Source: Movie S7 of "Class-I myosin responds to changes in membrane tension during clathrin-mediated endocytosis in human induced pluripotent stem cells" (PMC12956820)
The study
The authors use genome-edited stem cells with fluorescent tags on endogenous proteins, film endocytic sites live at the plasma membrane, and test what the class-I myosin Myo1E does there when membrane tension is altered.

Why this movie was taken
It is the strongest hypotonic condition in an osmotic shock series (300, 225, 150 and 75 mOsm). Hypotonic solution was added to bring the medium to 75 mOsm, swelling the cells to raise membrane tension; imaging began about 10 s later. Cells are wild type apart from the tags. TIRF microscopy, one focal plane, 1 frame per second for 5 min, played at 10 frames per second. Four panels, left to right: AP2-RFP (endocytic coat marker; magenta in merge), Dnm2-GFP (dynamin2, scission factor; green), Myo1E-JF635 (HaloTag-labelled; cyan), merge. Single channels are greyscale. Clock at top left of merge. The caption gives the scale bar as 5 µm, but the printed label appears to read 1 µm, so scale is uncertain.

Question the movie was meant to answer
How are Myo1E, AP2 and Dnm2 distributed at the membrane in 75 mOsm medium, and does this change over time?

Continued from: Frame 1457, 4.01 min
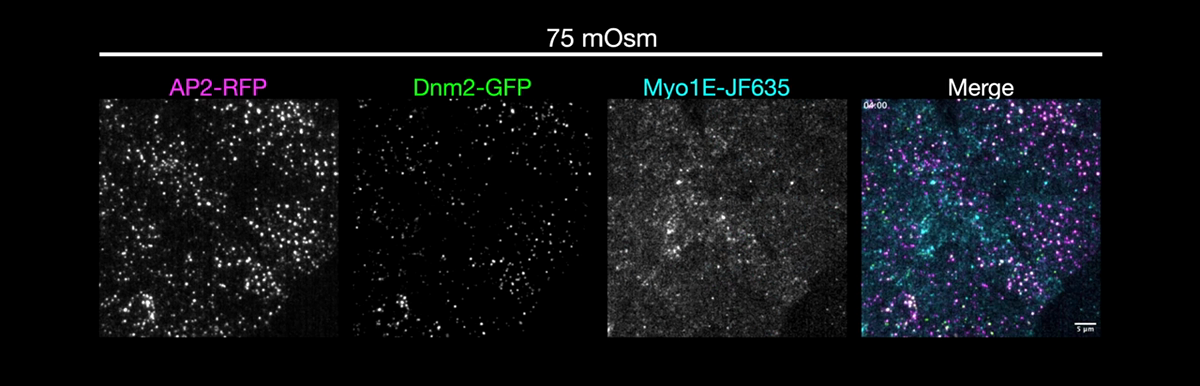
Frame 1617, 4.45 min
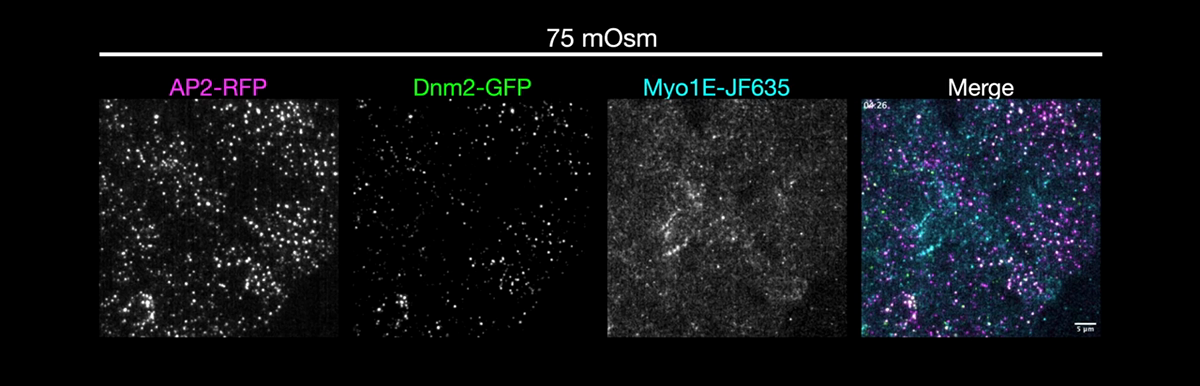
Myo1E is lining up into linear arrays across its domain over these 26 s. The long-lived base stretches from a granular focus into a narrow oblique band by about 17 s. The streak above it first loosens into scattered puncta, then re-forms as a long beaded line toward the arch. On the opposite side, the single bright focus holds its place while the puncta around it thin. Such lines would fit Myo1E on cortical actin being bundled or aligned, perhaps under membrane load, though actin is unlabelled and membrane ridges could look similar.

The coated site by the upper AP2 cluster disappears. Its Myo1E peaks about 2 s in, its AP2 falls to almost nothing by about 10 s, Dnm2 drops sharply too, and Myo1E fades within a few seconds more. This looks like one pit finishing, by internalisation or by coat disassembly, after Myo1E gathered on it. In related stem cells, branched actin assembles mainly at coated sites that have stalled (PMC9217951), and this coat had been present since imaging began. Short Myo1E strands then appear in the membrane beside the cluster. An older Myo1E focus in an AP2-poor region farther across gains brighter neighbours.

At the free margin, the rounded patch returns with its rim in the same place, which makes a bleb or spreading protrusion likelier than flicker. Most AP2 sites and brighter Dnm2 sites keep their pattern throughout.

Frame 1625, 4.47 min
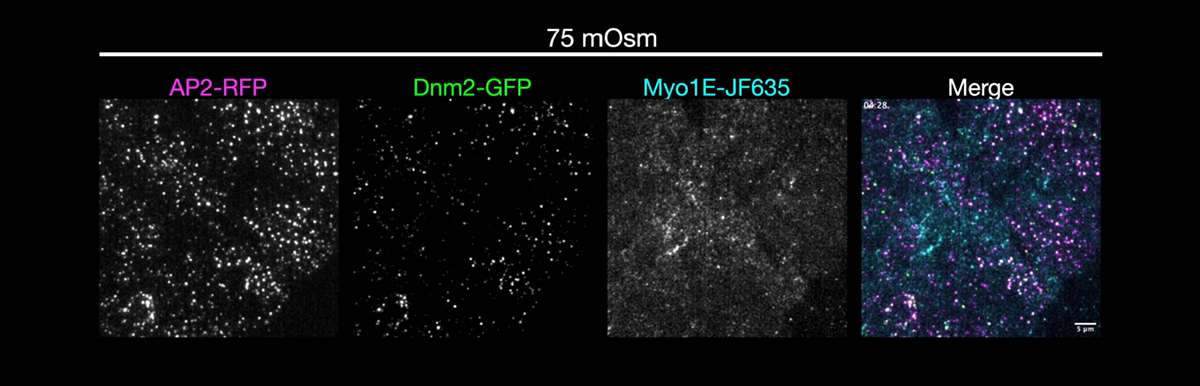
Myo1E loosens along part of its array within 2 s, while the oblique band at the long-lived base holds. The band shortens toward its lower end and then recovers its slanted, beaded shape. The line above it first thickens and then breaks into faint puncta, and the cluster at the top of the arch also thins. Myo1E may therefore be held more firmly at the base, perhaps on denser cortical actin, while molecules above it exchange or their filaments shift. Actin is unlabelled, though, and a brief rise in haze midway makes small intensity changes unreliable.

At the free margin, the rounded patch dims and largely loses its rim, as it has before. That weakens my recent preference for a growing bleb or protrusion, since changing contact with the glass could make the rim come and go.

AP2 and Dnm2 sites are essentially unchanged, so the coats again do not follow Myo1E's rapid rearrangement.

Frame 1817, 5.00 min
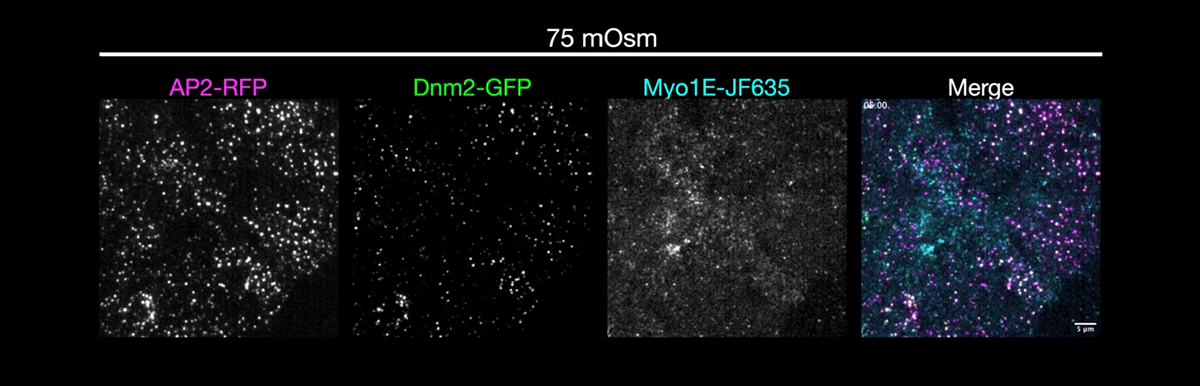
Myo1E gathers back into a compact focus at its long-lived base, so the linear arrays were another passing arrangement. The oblique band keeps its slanted, beaded form for roughly the first 20 s, then shortens over the last 10 s or so into a bright clump with one small outlier. The line above it broadens into a granular patch, and the arch thins on the side toward the free margin. Myo1E probably sits on cortical actin whose filaments rearrange around a persistent anchor, though actin is unlabelled and membrane–glass contact may contribute. In the AP2-poor region the newer neighbours disperse but the older focus stays, and the rounded margin patch is still visible but faint.

Most AP2 sites keep their pattern to the end, although the upper cluster has thinned. About 40% of the sites seen at the start could be followed through all five minutes, and only about two in five AP2 sites now carry Dnm2, against three in four at the start. The diffuse Myo1E haze has also fallen to roughly a third, while AP2 brightness has held, so the membrane has not simply lifted out of view. Over five minutes, Myo1E therefore reorganises mainly by region while coats are long-lived and poorer in dynamin. That fits slowed internalisation under tension, which this movie alone cannot prove.

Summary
AP2 builds clathrin coats on the lower membrane, Dnm2 joins to cut the necks, and Myo1E can link membrane to actin. About 10 s after the shock (00:00), AP2 and Dnm2 marked many discrete sites, while Myo1E was mostly diffuse with faint patches. By 01:02 Myo1E had concentrated in two patches joined by an arch, largely beside or between coats. It then spread and gathered repeatedly: a mesh with a base and strand by 02:15, lines around 04:26, and a compact focus at the long-lived base at 05:00. Meanwhile its diffuse haze fell to about a third. Cortical actin remodelling probably drives the regional changes, but actin is unlabelled and contact with the glass may contribute.

AP2 sites were long-lived: about 40% of those present at the start could be followed to the end, though the upper cluster thinned. The share of AP2 sites carrying Dnm2 fell from about 74% to 40%, fastest in the first 90 s.

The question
Largely answered for distribution, not for cause. AP2 and Dnm2 stay punctate. AP2 number and brightness hold, while Dnm2 leaves many sites. Myo1E goes from haze to regional domains that reorganise in much the same area. On average it is slightly brighter at Dnm2 sites than beside them, but most coats never show a distinct focus. One clear exception is a coat below the upper cluster, where Myo1E built up to about 04:02 just before AP2 was lost by 04:10.

The study's 300 mOsm Myo1E movie differs: about 17% of AP2 sites last throughout, Dnm2 occupancy stays near 72–77%, and the Myo1E haze is steady. It also shows regional Myo1E patches, so these are not unique to swelling. The study's ArpC3 movies show no longer AP2 survival at 75 than at 300 mOsm, so the slow turnover here may be partly this field. Each is a single field, and tension is unmeasured.

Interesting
1. Myo1E keeps a base for most of the movie while strands and arches around it change within seconds. ArpC3 forms similar-looking ribbons and patches in other cells at both osmolarities, which supports a cortical branched-actin scaffold. I am confident of the pattern, less of the cause. Test: image Myo1E with ArpC3 and a membrane marker, photobleach Myo1E, and inhibit Arp2/3.

2. Dnm2 and diffuse Myo1E both decline while AP2 does not. A general focus loss should have dimmed AP2 too, and their stability at 300 mOsm argues against bleaching if exposures matched. Coats may be failing to reach scission. Confidence is moderate, as the 75 mOsm ArpC3 movie shows only a brief early Dnm2 drop. Test: track Dnm2 arrivals per AP2 site across many cells, with matched exposure.

3. One coat present from 00:00 gathered Myo1E for about 40 s, then lost AP2, Dnm2 and Myo1E within roughly 10–15 s. It may be a stalled pit rescued by actin and Myo1E; few other losses here show such a burst. Confidence is high in the sequence, low in how general it is. Test: measure Myo1E bursts before AP2 loss in many cells, with and without Arp2/3 inhibition.

